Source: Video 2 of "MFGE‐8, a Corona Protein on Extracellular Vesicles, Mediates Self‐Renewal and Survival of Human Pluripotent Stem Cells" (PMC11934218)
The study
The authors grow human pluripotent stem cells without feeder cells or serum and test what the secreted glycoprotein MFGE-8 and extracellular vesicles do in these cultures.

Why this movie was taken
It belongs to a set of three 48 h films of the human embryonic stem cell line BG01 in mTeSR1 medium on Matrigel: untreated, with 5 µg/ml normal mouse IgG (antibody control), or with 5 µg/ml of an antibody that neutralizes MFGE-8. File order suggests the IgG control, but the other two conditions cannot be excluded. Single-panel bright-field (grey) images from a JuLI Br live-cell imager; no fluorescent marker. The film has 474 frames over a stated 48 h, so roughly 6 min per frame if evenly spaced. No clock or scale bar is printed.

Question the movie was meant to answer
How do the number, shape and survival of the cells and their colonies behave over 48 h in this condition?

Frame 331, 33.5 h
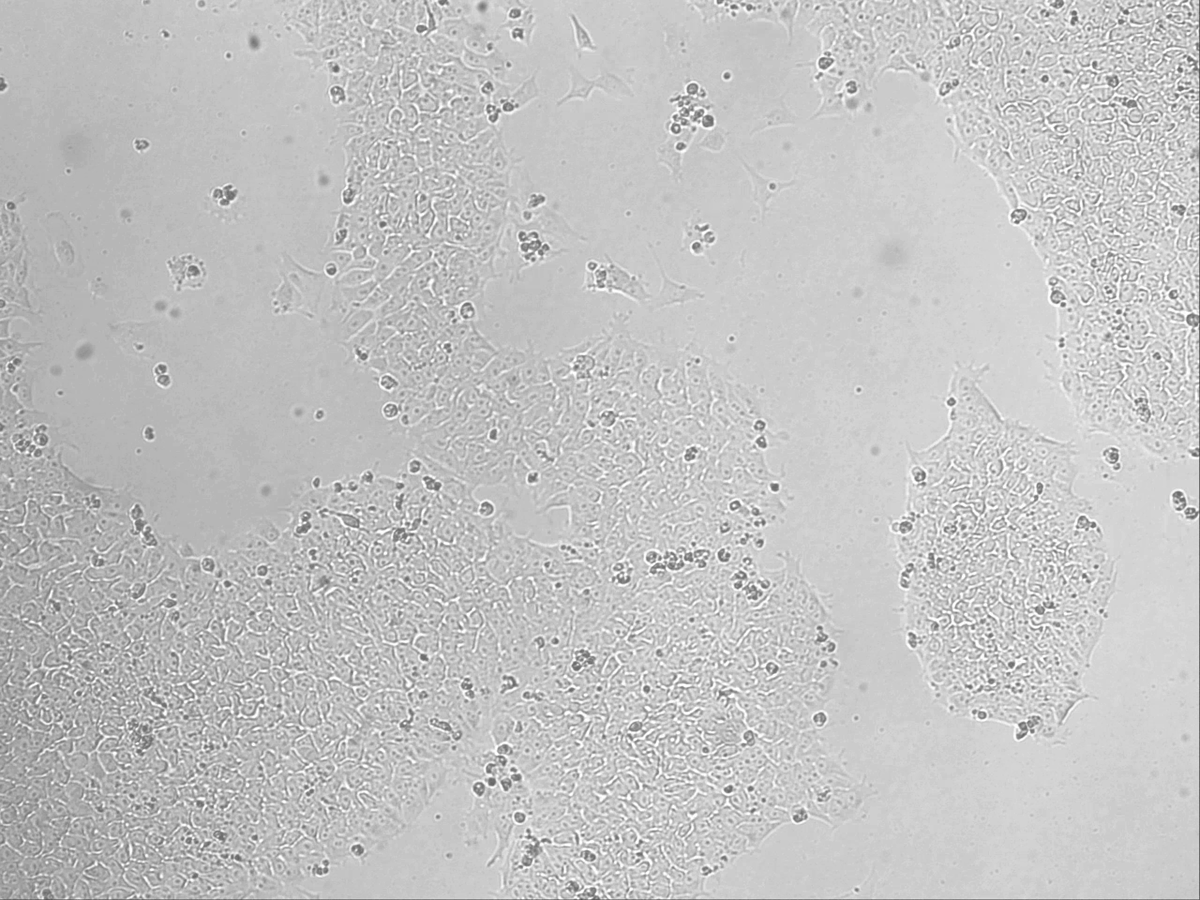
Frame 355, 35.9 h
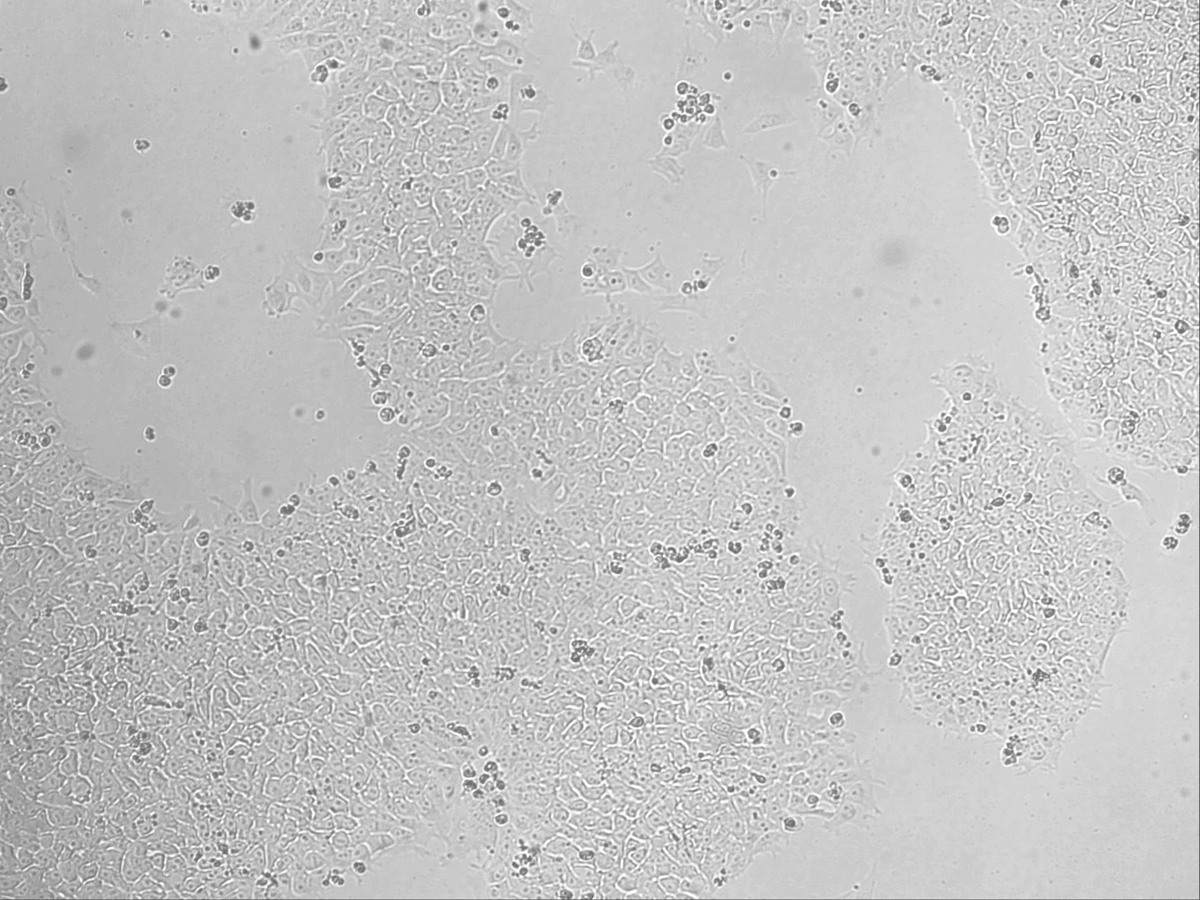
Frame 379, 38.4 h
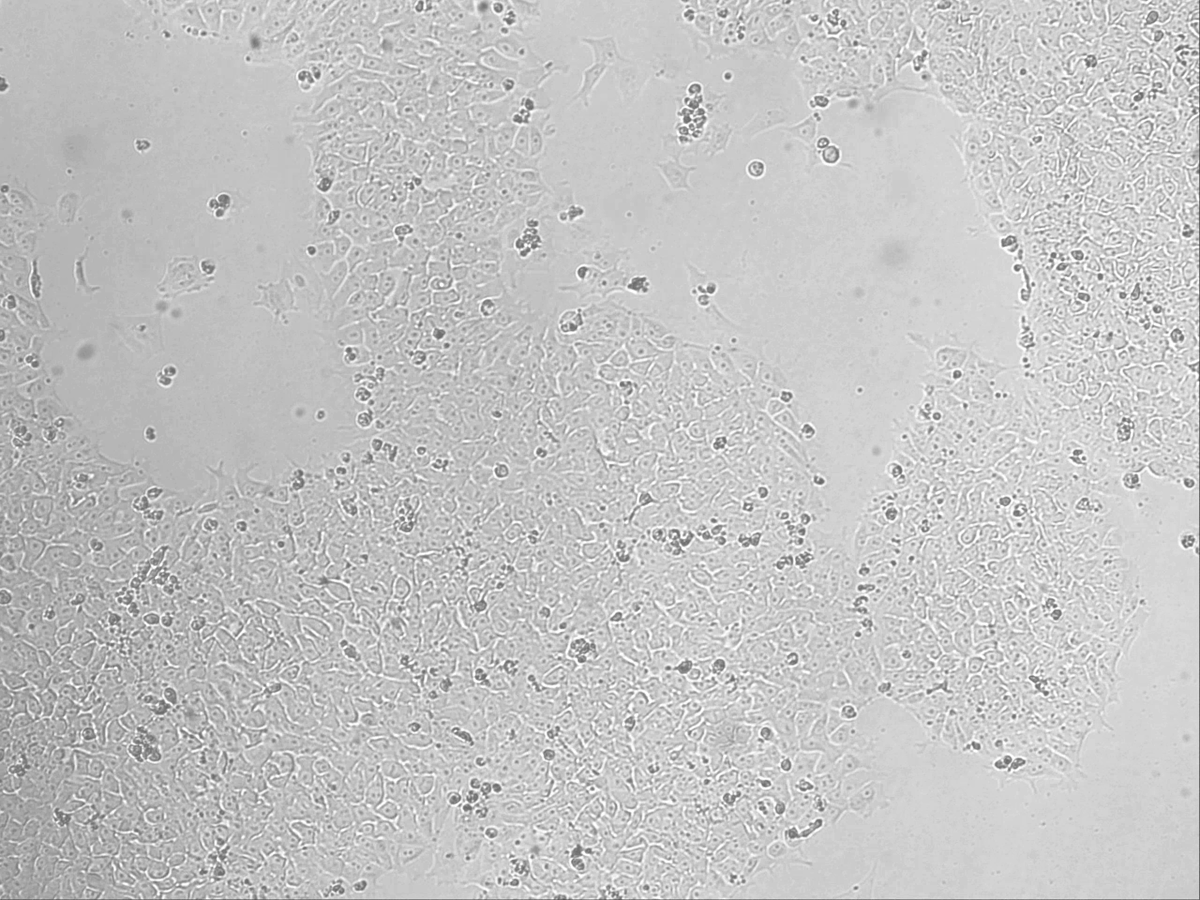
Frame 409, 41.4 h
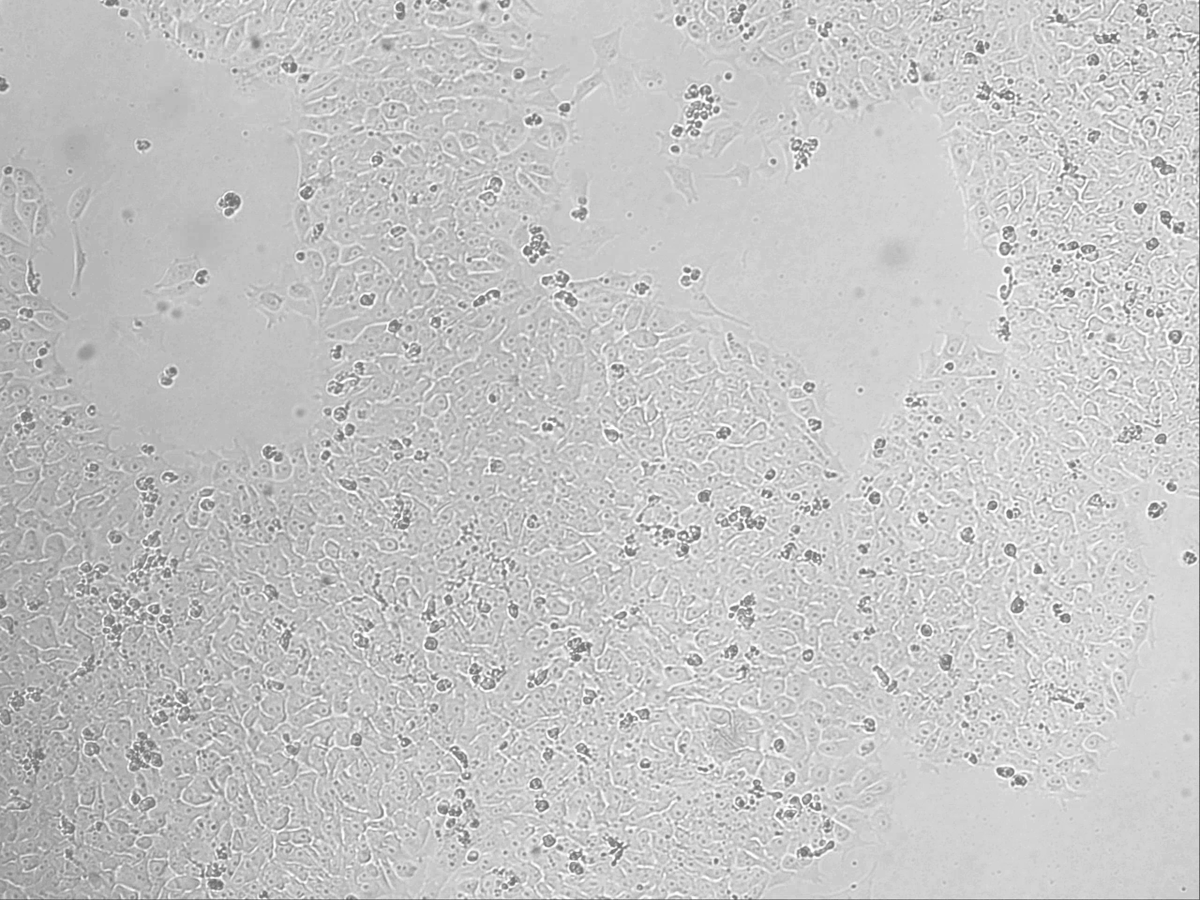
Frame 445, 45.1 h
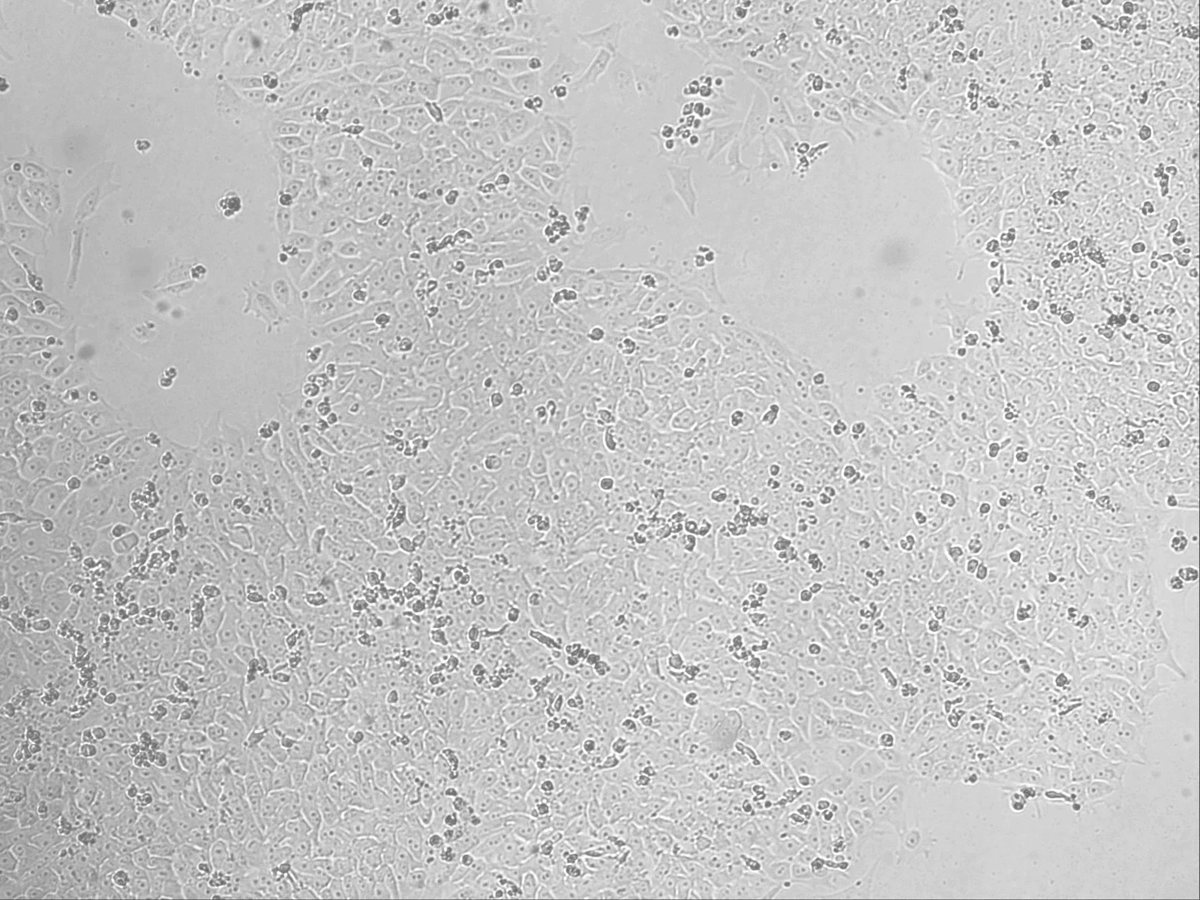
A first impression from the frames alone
Cell flattening appears region by region, with the lower right-hand colony flattening around the time it fuses. Seen: by about 33.5 h the bottom-centre edge cells are already large and flat with clear nucleoli, while the lower right-hand and upper-right colonies keep a compact, contrasty texture. The lower right-hand colony loses that texture at about 36-40 h, during and just after it joins both neighbours. The upper-right colony still looks compact at about 41-42 h and flattens later. Inference: joining a larger sheet could relieve rim tension or trigger an unjamming-like transition, or a differentiation-like state could spread across contacts. Staggered local timing or a focus gradient could look the same. The notes record flattening from about 38 h but not this spatial order.

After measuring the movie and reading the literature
Stem-cell regions flatten close together; fusion not shown causal
Late in this two-day film five measured regions of a stem-cell culture lose their tightly packed look within about 3.5 hours of one another, and the one isolated colony starts spreading before it touches its neighbours, so the film gives no good reason to think that colony fusion causes the flattening.

What this film cannot test comes first. It has no markers, no replicate field and only one isolated colony, and that colony fuses. The treatment is unsure, and single-cell areas were not measured. The cause of flattening is therefore open.

The flattening itself is seen. Compact, high-contrast cells become larger and flatter with clear nucleoli. Cell-border density falls 33-53% in 5 of 5 regions that could be timed; two more could not. Focus stays steady. Each exposure is held for six frames, so the real step is about 37 minutes.

The proposed order, bottom-centre then lower-right then upper-right, is mostly not borne out. Midpoints run from 38.6 to 42.1 h. The upper-right colony does trail the lower-right by about an hour (0.1-2.1), but the bottom-centre interior is as late as the upper-right. The flat bottom-centre cells at 33.5 h are rim cells whose border density was already low at 23 h. Rims are sparser in borders than interiors from the first frame in 3 of 3 films, as expected from known edge mechanics (PMC4585749).

For fusion, evidence points both ways. The lower-right colony lost most of its texture after contact: 0.98 of maximum at 34 h, 0.65 at 41.5 h. Yet its outline had already grown 27-35% beforehand. Expansion slowed or stalled between 22 and 30 h and resumed in 5 of 5 windows, faster than before in 4 of 5. In s005, border density held after fusion in 5 of 6 patches, one dipping at the last point. Its lower-right colony met its neighbour at about 42-44 h with no measured fall by 48 h.

Other results limit my reading. s005 also sped up its spreading, without lasting flattening, and the main film's relative surge is only slightly above its early rate. Some regional lags are real. The test for a wave from the contact side was imprecise.

I infer a field-wide change with local lags and ordinary rim effects, at about 60%. Ageing medium, crowding, early decline, antibody or differentiation could each be the cue.

The paper mentions only 'prominent morphological changes'; Figs 1, 4 and 7 plot no regional shape, and Fig S3a could not be shown. Bench advice already links merging and missed feeding to differentiation (PMC3152239). Segmented cells, OCT4 staining, and isolated colonies followed with and without fresh medium would decide it.

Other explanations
1. Fusion relieves rim tension or triggers unjamming (about 12%). For: in LR (n = 1) most loss follows contact within 3-5 h. Against: growth precedes contact; 5 of 6 fused s005 patches keep texture to at least 45 h. Tension was not measured.

2. A differentiation-like state spreads through contacts (about 8%). For: regional lags exist. Against: UR and bottom-centre cannot be separated. The contact-side test in LR was too imprecise to exclude it.

3. Independent local timing by colony size, density or age (about 17%). For: strip to bottom-centre differ by 3.5 h. Not separated from the best reading.

4. Focus or illumination artefact (about 3%). Against: steady specks and debris, clearer nucleoli.

Not exclusive: rim-interior difference explains the flat bottom-centre cells at 33.5 h (about 85%). If this is the antibody film (about 20%), neutralising MFGE-8 could be the shared cue; s001, with much stronger scattering and death, looks likelier to be that film.

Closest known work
Nearest: PMC4585749 (opened by passage search). Same: hESC colony rims differ from interiors (actin, myosin, traction) and differentiate first in a band of constant width. Differs: BMP4-induced; no fusion timing in the passages read.

PMC3152239 (opened by passage search). Same: warns that merged colonies can increase differentiation and that cultures must be fed daily. Differs: bench advice, no time course.

PMC9656397 (opened by passage search). Same: loose packing marks 'bad' hPSC colonies, larger cells in line AD3. Differs: not aligned to contact.

PMC4743914 (opened by passage search): healthy, unhealthy and dying hESC colonies in time-lapse; smoke-treated, no fusion alignment in the passages read.

PMC11595361 (opened by passage search): tracking stops at merging.

Left as new: only the near-together timing of texture loss in five regions of one field.

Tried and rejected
Per-tile half-fall map: too noisy, with early false times from debris and passing edges; not used. Sigmoid fits for the bottom-centre rim (32.7-44.5 h) and 'mid' patch (30.4-47.0 h) did not constrain timing. Dark-spot count meant for nucleoli followed the border mesh; not used as a cell count. LR outline after it merges in the mask includes UR; dropped. A combined check returned no output and was rerun as checks. Debris mask includes a dilated border, so only its change is used. Ridge density is a proxy: by eye some s005 cells near the late junction also look larger at 48 h although the lower-right patch's ridge density is unchanged. Single-cell segmentation was not attempted because borders are incomplete when cells are compact.

